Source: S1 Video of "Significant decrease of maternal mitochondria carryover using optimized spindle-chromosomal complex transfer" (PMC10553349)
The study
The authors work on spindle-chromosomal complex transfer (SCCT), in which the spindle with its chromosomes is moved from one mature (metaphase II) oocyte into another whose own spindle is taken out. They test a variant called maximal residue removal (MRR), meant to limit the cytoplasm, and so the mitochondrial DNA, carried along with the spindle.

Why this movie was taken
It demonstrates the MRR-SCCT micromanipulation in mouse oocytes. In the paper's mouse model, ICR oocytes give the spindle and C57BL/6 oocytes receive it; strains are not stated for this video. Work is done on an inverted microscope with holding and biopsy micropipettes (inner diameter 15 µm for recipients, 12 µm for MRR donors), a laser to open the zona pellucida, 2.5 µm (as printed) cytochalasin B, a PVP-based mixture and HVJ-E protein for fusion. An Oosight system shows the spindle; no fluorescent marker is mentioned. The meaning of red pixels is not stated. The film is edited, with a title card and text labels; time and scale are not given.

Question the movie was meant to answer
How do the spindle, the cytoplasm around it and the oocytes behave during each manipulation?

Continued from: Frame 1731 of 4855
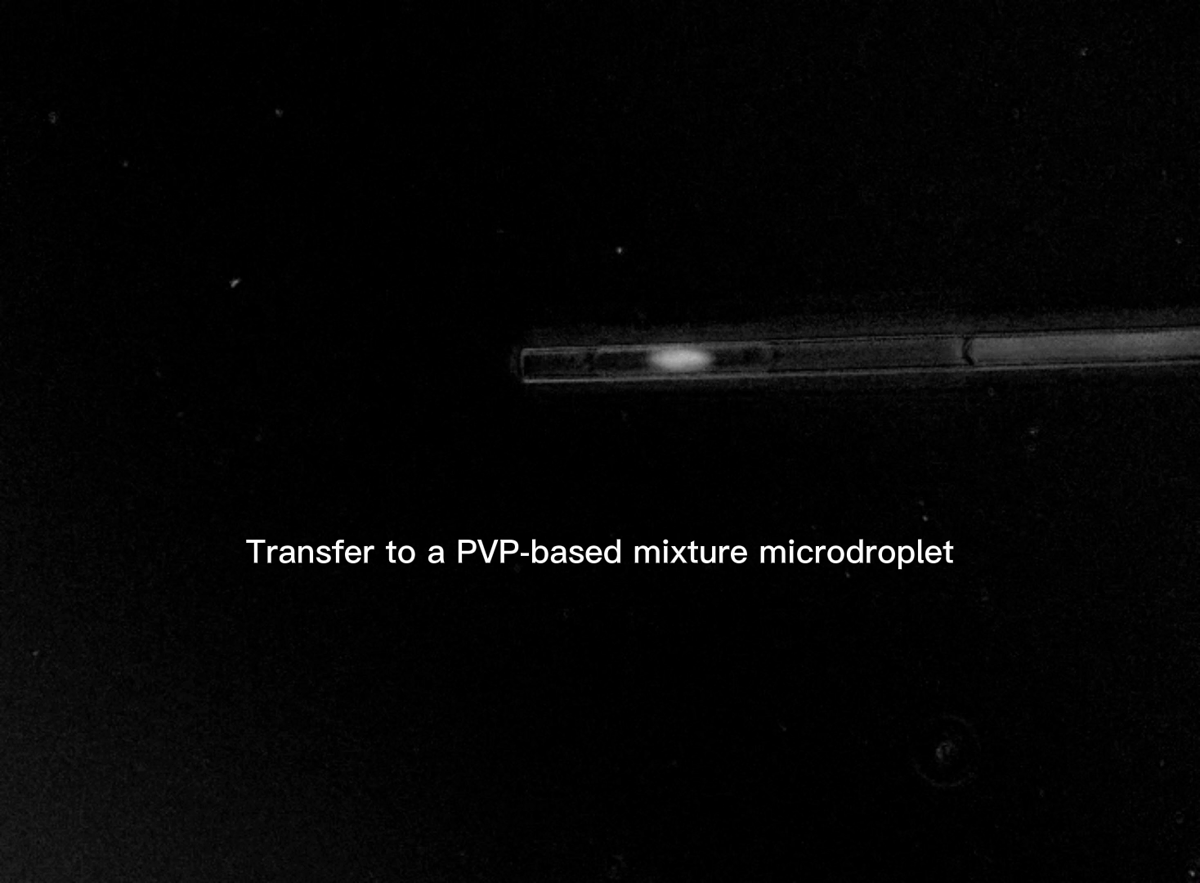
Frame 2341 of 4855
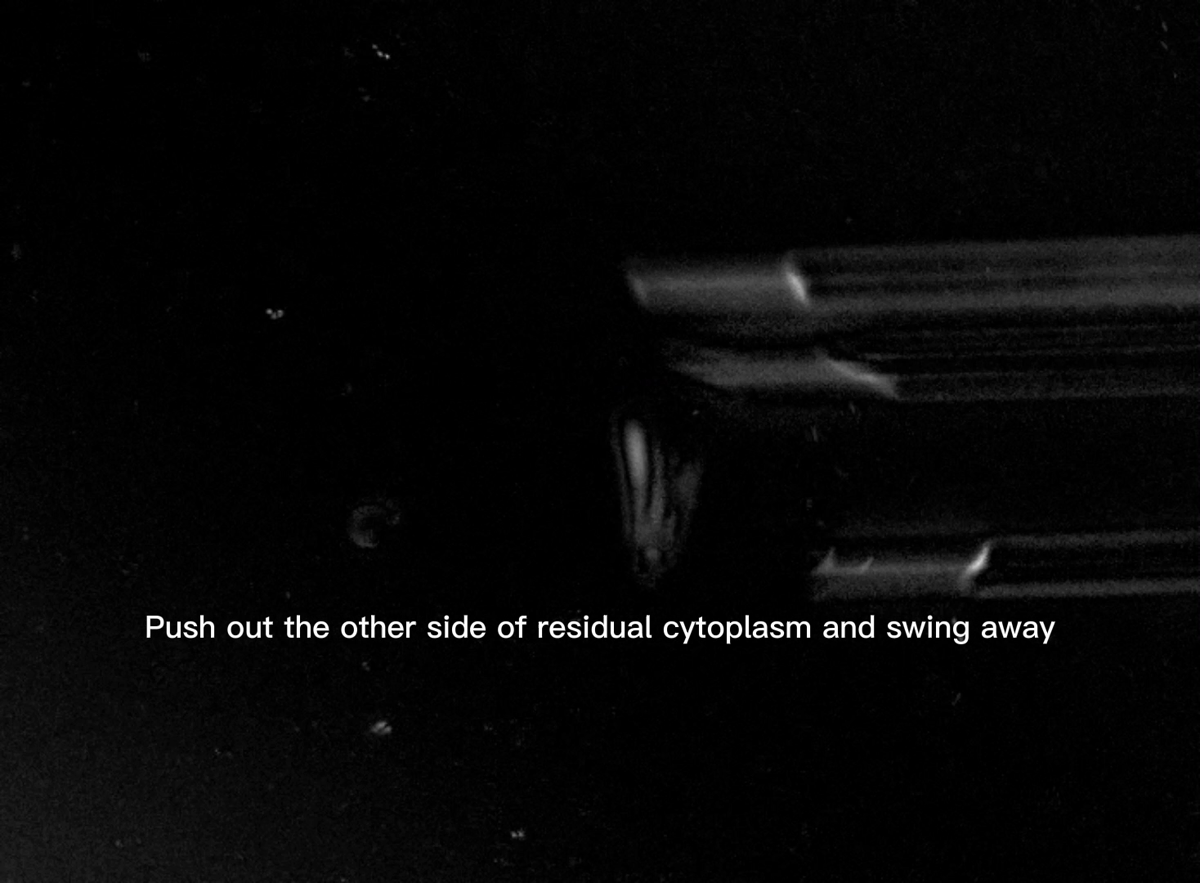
The karyoplast is being trimmed by shear, one side at a time. The first cytoplasm is pushed out of the pipette mouth as a dim rounded lobe while the spindle plugs the opening. Repeated swings drag the lobe from side to side in the viscous PVP mixture. It stretches into a long, bent finger, then shrinks, and by the end nothing projects ahead of the spindle; soon afterwards a rounded body lies free nearby. The piece was probably drawn to a neck and shed, helped by cytochalasin-softened actin, although the break itself is not resolved. The label claims an intact membrane, and no visible dispersal of the remaining piece argues against it.

The whole karyoplast is then expelled. Outside the glass it appears as a streaked body with the bright spindle at one end and a dim tail of remaining cytoplasm at the other. The pipette's movements swing it around, so it is being turned to offer its untrimmed side. The spindle stays a single bright oval throughout, so its microtubules remain aligned through the shear and through being free in the medium. Movement during polarized-light capture produces the repeated outlines, so they are not spindle splitting or fraying. The second side is not yet trimmed.

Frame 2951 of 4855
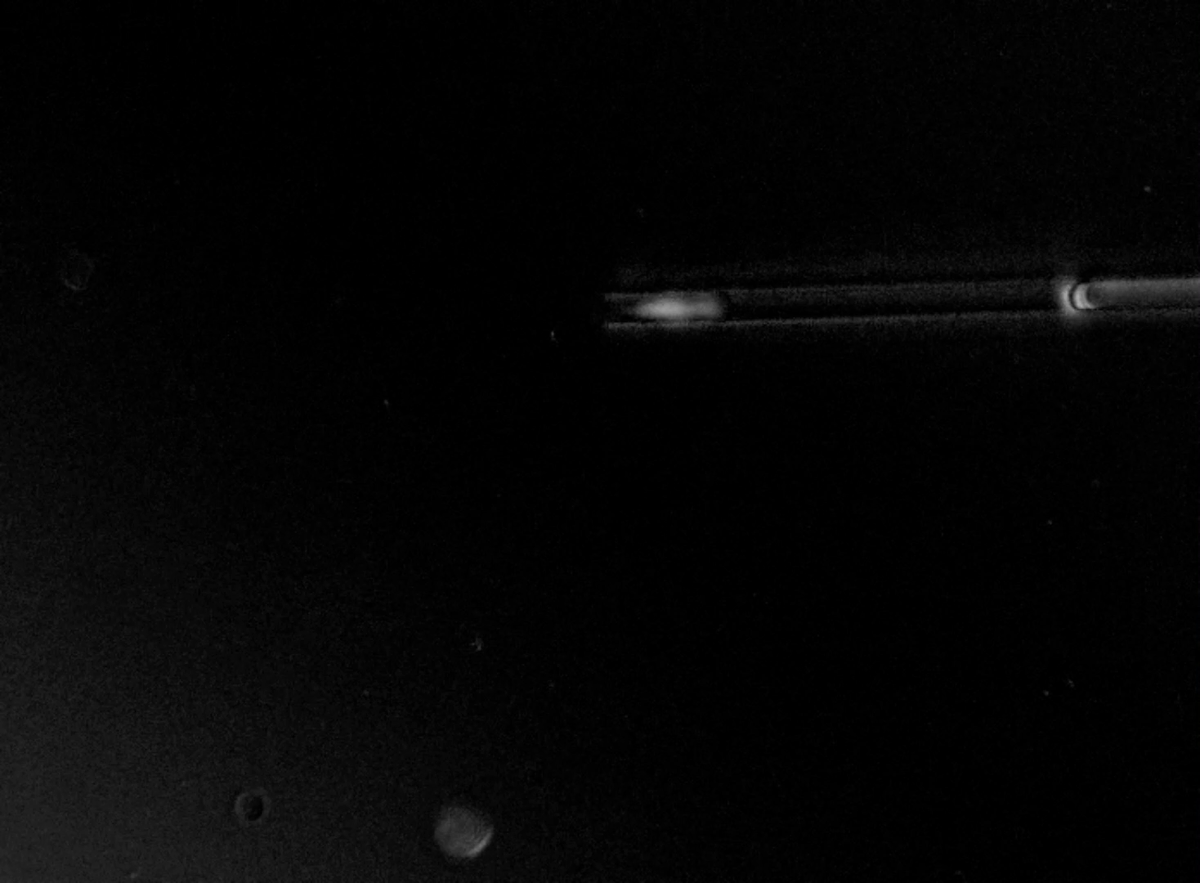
The karyoplast is reversed, and its second mass of cytoplasm is sheared away. While free, it comes to lie with its spindle end facing the pipette. Suction then draws it in spindle first, leaving the untrimmed cytoplasm toward the mouth. This allows the same opening to trim the opposite side.

The spindle stretches slightly as it is sucked in, then relaxes to a compact oval with a dim region ahead of it. It is pushed back to the mouth, the dim lobe bulges out, and renewed swings drag the lobe to alternate sides. Viscous drag probably thins its neck, as on the first side. The lobe rounds up near the end and is then gone, leaving the spindle at the mouth with only short dim margins. The karyoplast is now reduced to little more than its spindle.

The microtubules stay aligned despite losing most of their cytoplasmic surroundings, suggesting that spindle structure does not depend on that bulk in the short term. Rounded bodies lie free nearby, perhaps resealed cytoplasmic fragments carrying mitochondria, though their origin is not followed. Neither a continuous membrane nor mitochondrial loss can be judged here.

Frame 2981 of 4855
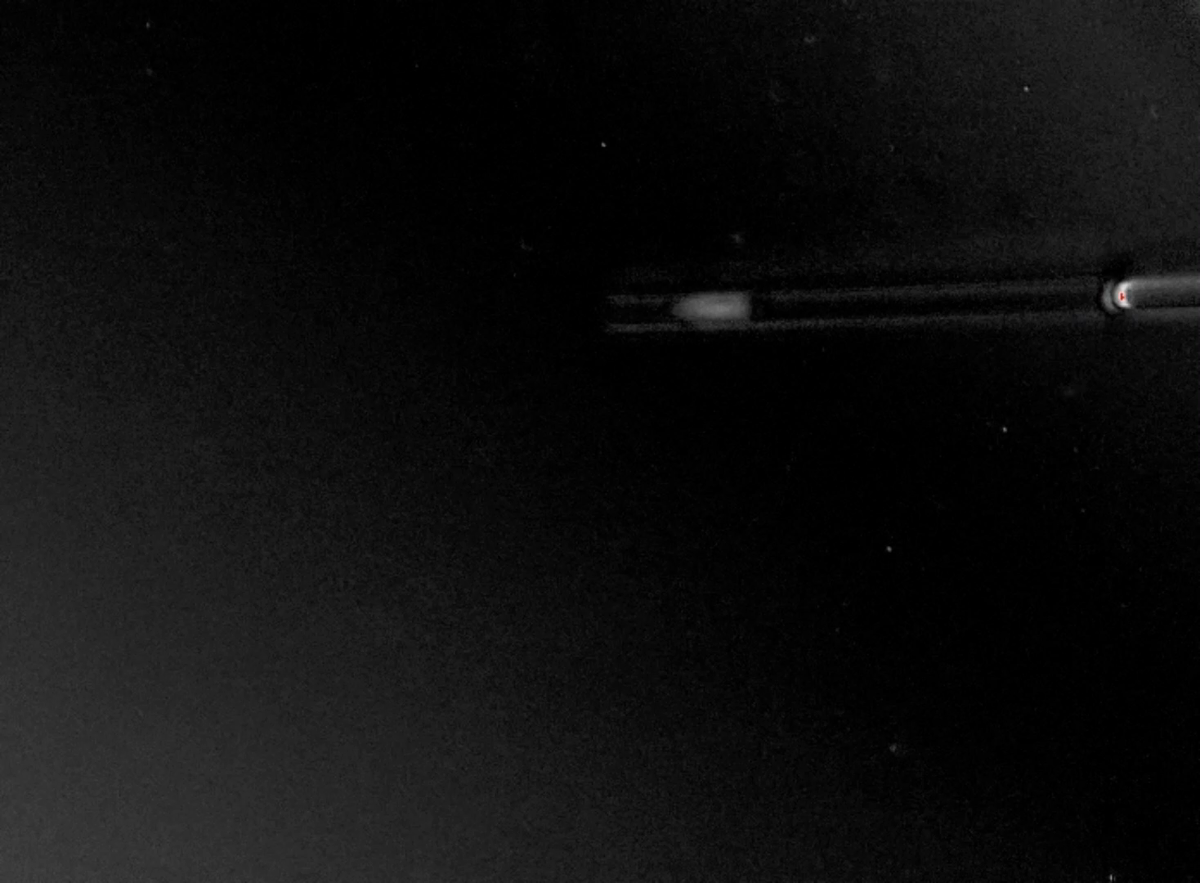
The trimmed karyoplast stays together as it is drawn slightly deeper into the pipette, away from the mouth. It travels nearly as far as the fluid boundary farther up the bore, so the fluid column probably carries it passively. That suggests it is not stuck to the glass, consistent with PVP reducing adhesion.

The spindle remains one compact birefringent body, with no sign of splitting or anaphase elongation, so its microtubules are still largely aligned. It looks somewhat shorter, dimmer and blunter at its inner end. A slight tilt or roll probably accounts for this, because birefringence depends on orientation and both focus and background shifted too; modest microtubule loss cannot be excluded. Only narrow margins of cytoplasm can be made out, and no further piece is seen to detach.

The free rounded bodies first change contrast with focus, then leave view as the surroundings change. This fits moving away from the trimming site rather than the bodies lysing, but the destination is not yet shown.

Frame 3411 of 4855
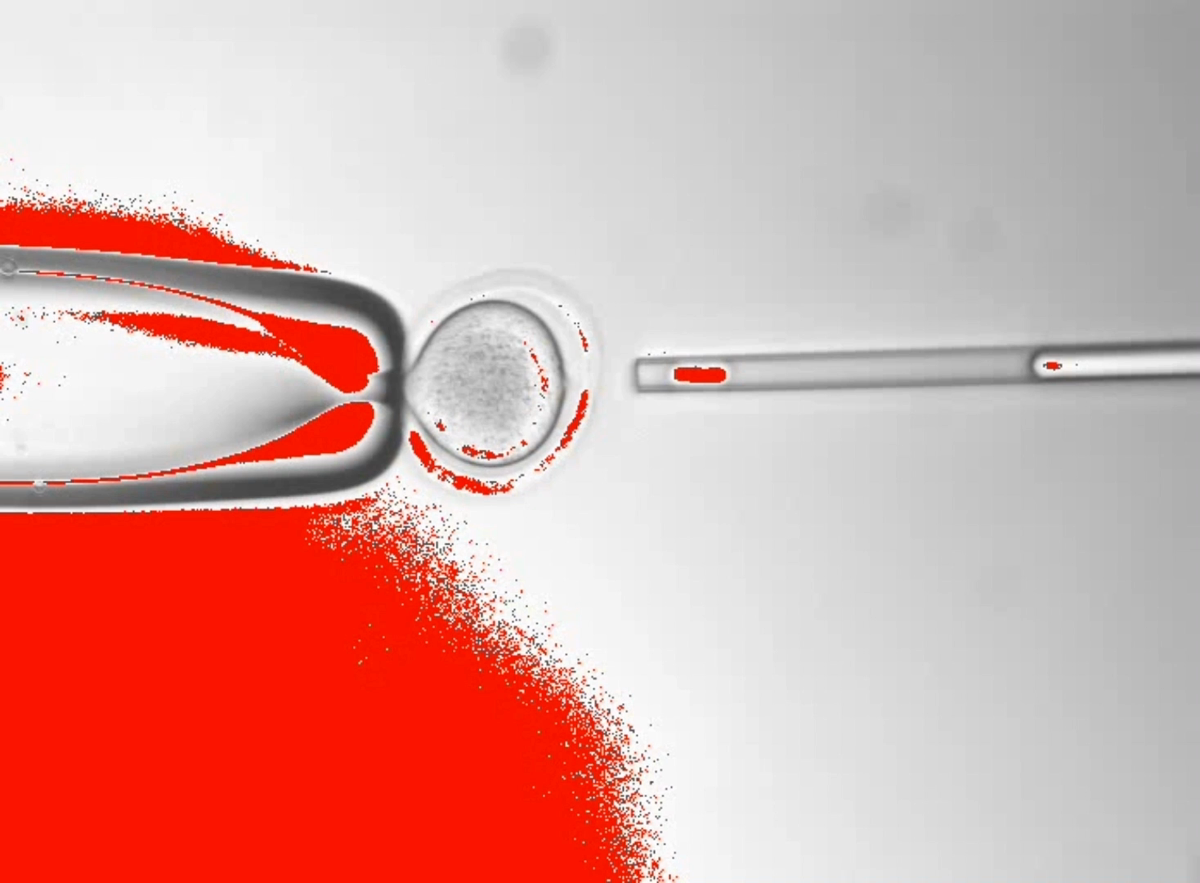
The trimmed karyoplast is shown beside what was probably cut from it, then primed for fusion. Two rounded, granular fragments, each about as wide as the pipette bore, lie by the mouth. They have sealed into intact spheres, and their granules suggest that organelles left with them. The karyoplast in the bore is smooth and bright and now little longer than the spindle, compared with roughly three spindle lengths before trimming. This fits removal of most of the cytoplasm, although mitochondria are not labelled.

During the labelled HVJ-E exposure, roughly half of the karyoplast is pushed out of the mouth, held there, then drawn back. HVJ-E's HN protein is known to bind sialic acid on cell surfaces, while its F protein drives membrane merger, so viral envelopes are probably now attached. Partial extrusion exposes membrane without losing the piece. Its exposed end forms a smooth dome and neither disperses nor leaks visibly, which supports a closed membrane.

The film then cuts to an oocyte on the holding pipette, presumably an enucleated recipient, with no distinct spindle visible. Its membrane looks intact and tapers toward the suction, leaving a wider perivitelline space facing the karyoplast. The karyoplast remains compact outside the zona; the patch over it matches patches on bright glass and background, so it probably marks saturation rather than a molecular change.

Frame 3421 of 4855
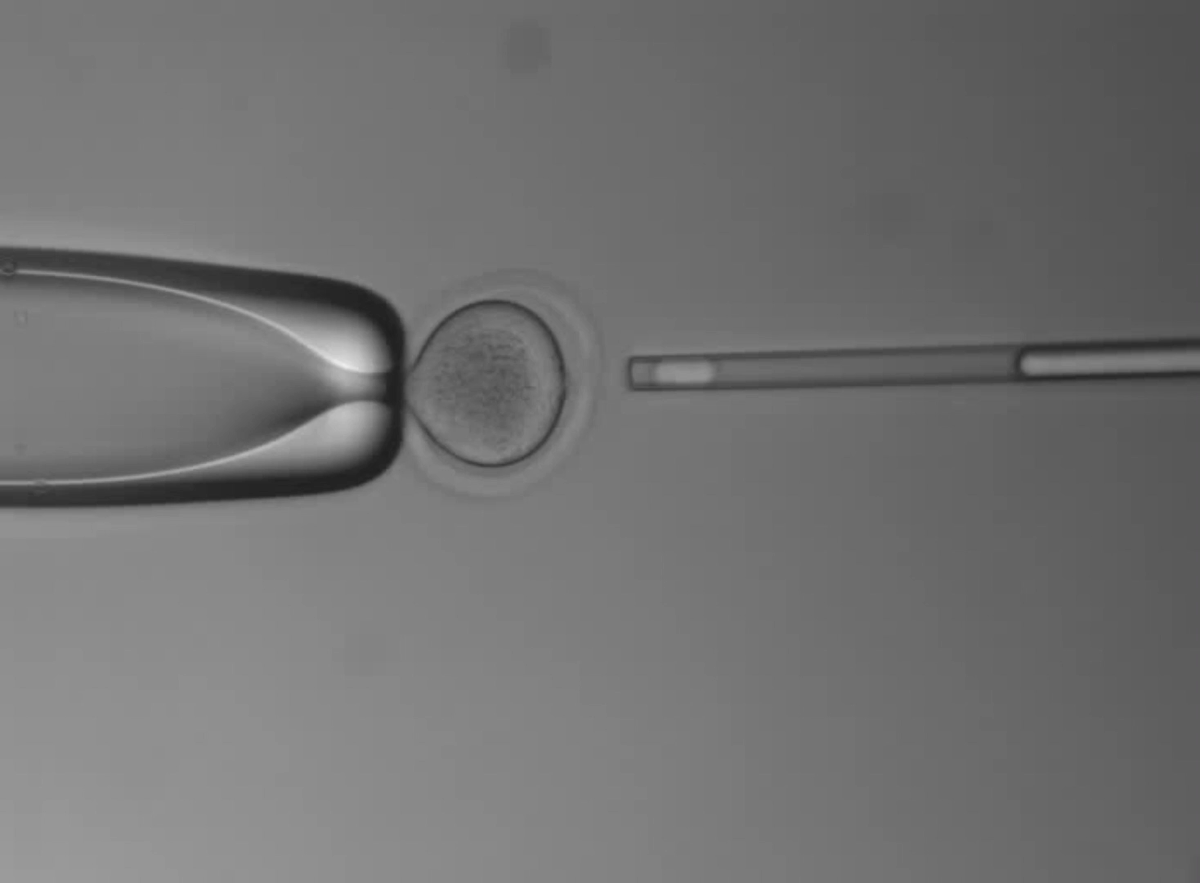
The recipient and karyoplast remain separate, and neither has visibly changed, so membrane contact and fusion have not begun. The red patches vanish everywhere at once as the image darkens, which supports saturation rather than any change in the karyoplast.

With the glare gone, the karyoplast appears as one compact, bright body filling much of the bore just inside the mouth. It has not visibly dispersed after HVJ-E exposure, but its spindle cannot be separated from its thin cytoplasmic rim here. It and the fluid boundary behind it may have edged toward the mouth, which would be passive carriage by the fluid column.

The oocyte keeps a continuous membrane, evenly granular cytoplasm and the same taper toward the suction. It still shows no bright spindle, which fits an enucleated recipient, although a spindle that was out of focus or poorly oriented could also go unseen.

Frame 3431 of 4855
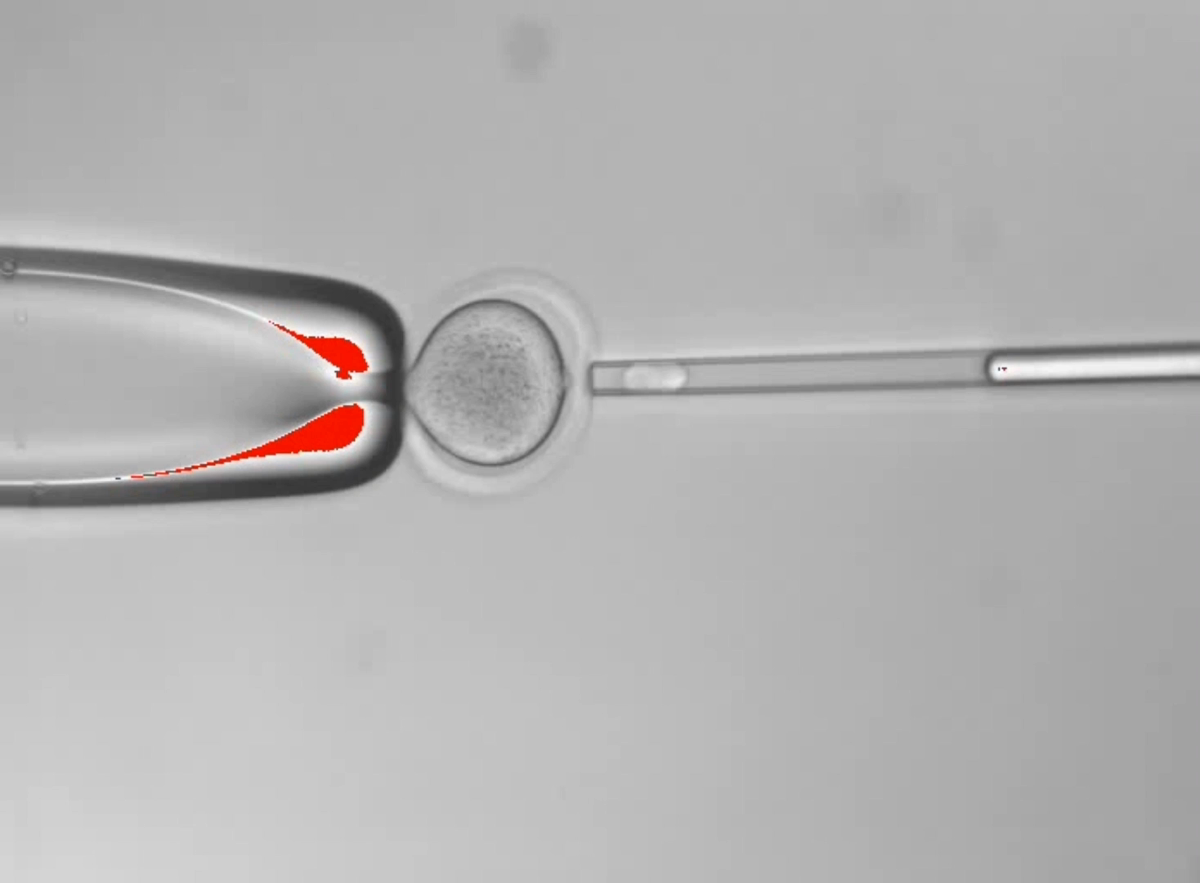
The karyoplast has been carried to the recipient's zona pellucida, but the two cells are still separate, so HVJ-E has not yet had a second membrane to fuse with. The pipette mouth now meets the outer zona edge without visibly denting the zona or the oolemma. The perivitelline space still lies between the karyoplast and the oolemma. Whether the mouth is lined up with a laser-made opening cannot be resolved.

The karyoplast keeps nearly the same place behind the mouth, and the fluid boundary farther up the bore travels with it. The whole pipette has therefore advanced, and the karyoplast is neither being expelled nor moving by itself. It remains compact, though its spindle is still not separable from its rim.

The recipient keeps its smooth, tapered outline and granular cytoplasm. A tiny point on the membrane facing the pipette was already present, so it is not a response to the approach; it may be a remnant of enucleation.

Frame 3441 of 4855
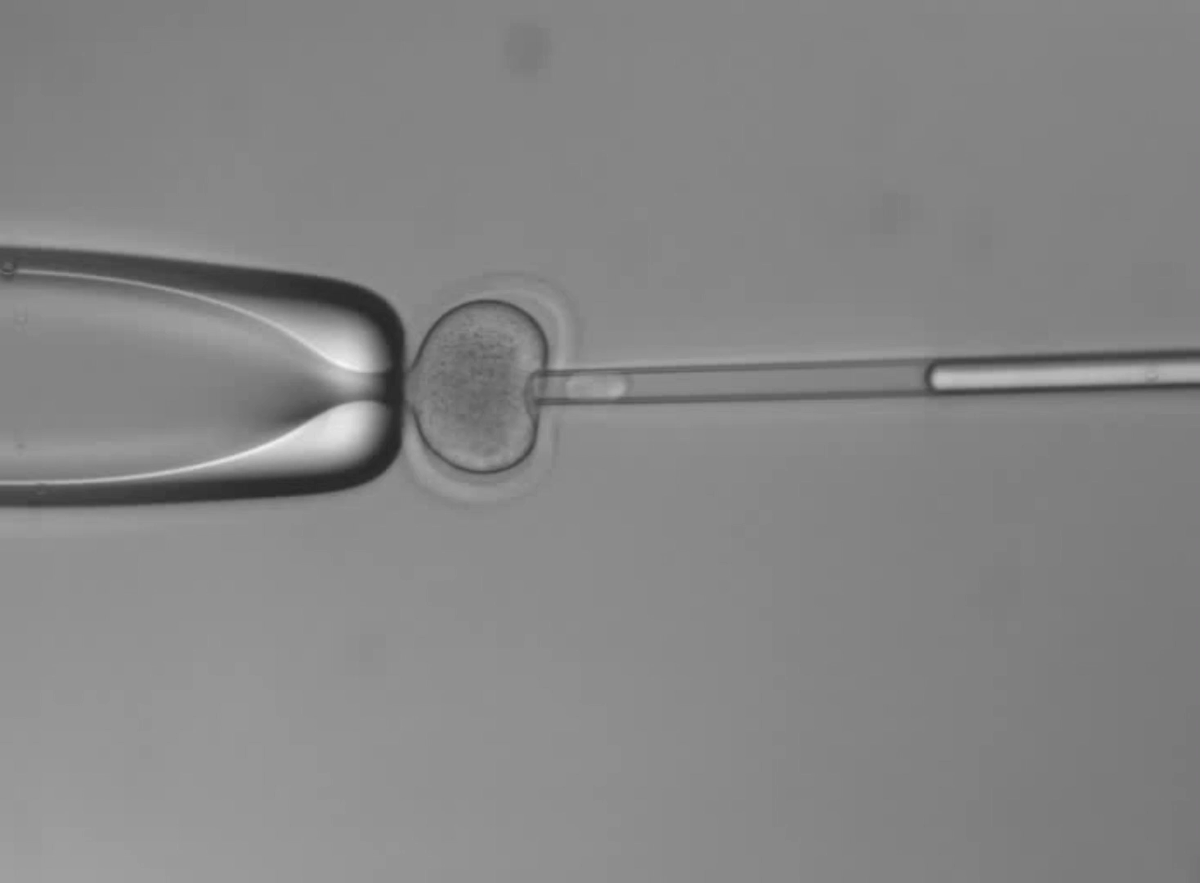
The recipient's membrane has now yielded to the pipette without visibly breaking, and the karyoplast has been brought inside the zona. The blunt pipette crosses the zona with only slight flattening of it, probably through the opening used for enucleation. It then presses the oolemma into a rounded pocket, giving the oocyte a kidney shape. The cell becomes narrower along the push and slightly taller across it, as expected if a roughly constant volume of cytoplasm is displaced sideways. Cytochalasin-softened cortex probably helps the membrane fold inward. The oolemma still curves around the mouth and no cytoplasm leaks, so this is indentation rather than injection.

The dent forms quickly, then largely holds. The karyoplast and fluid boundary keep their distances from the mouth, so both are carried by the advancing pipette. The karyoplast remains compact, with a gap still separating it from the oolemma. Without that contact, HVJ-E cannot yet join the membranes, and fusion has not begun.

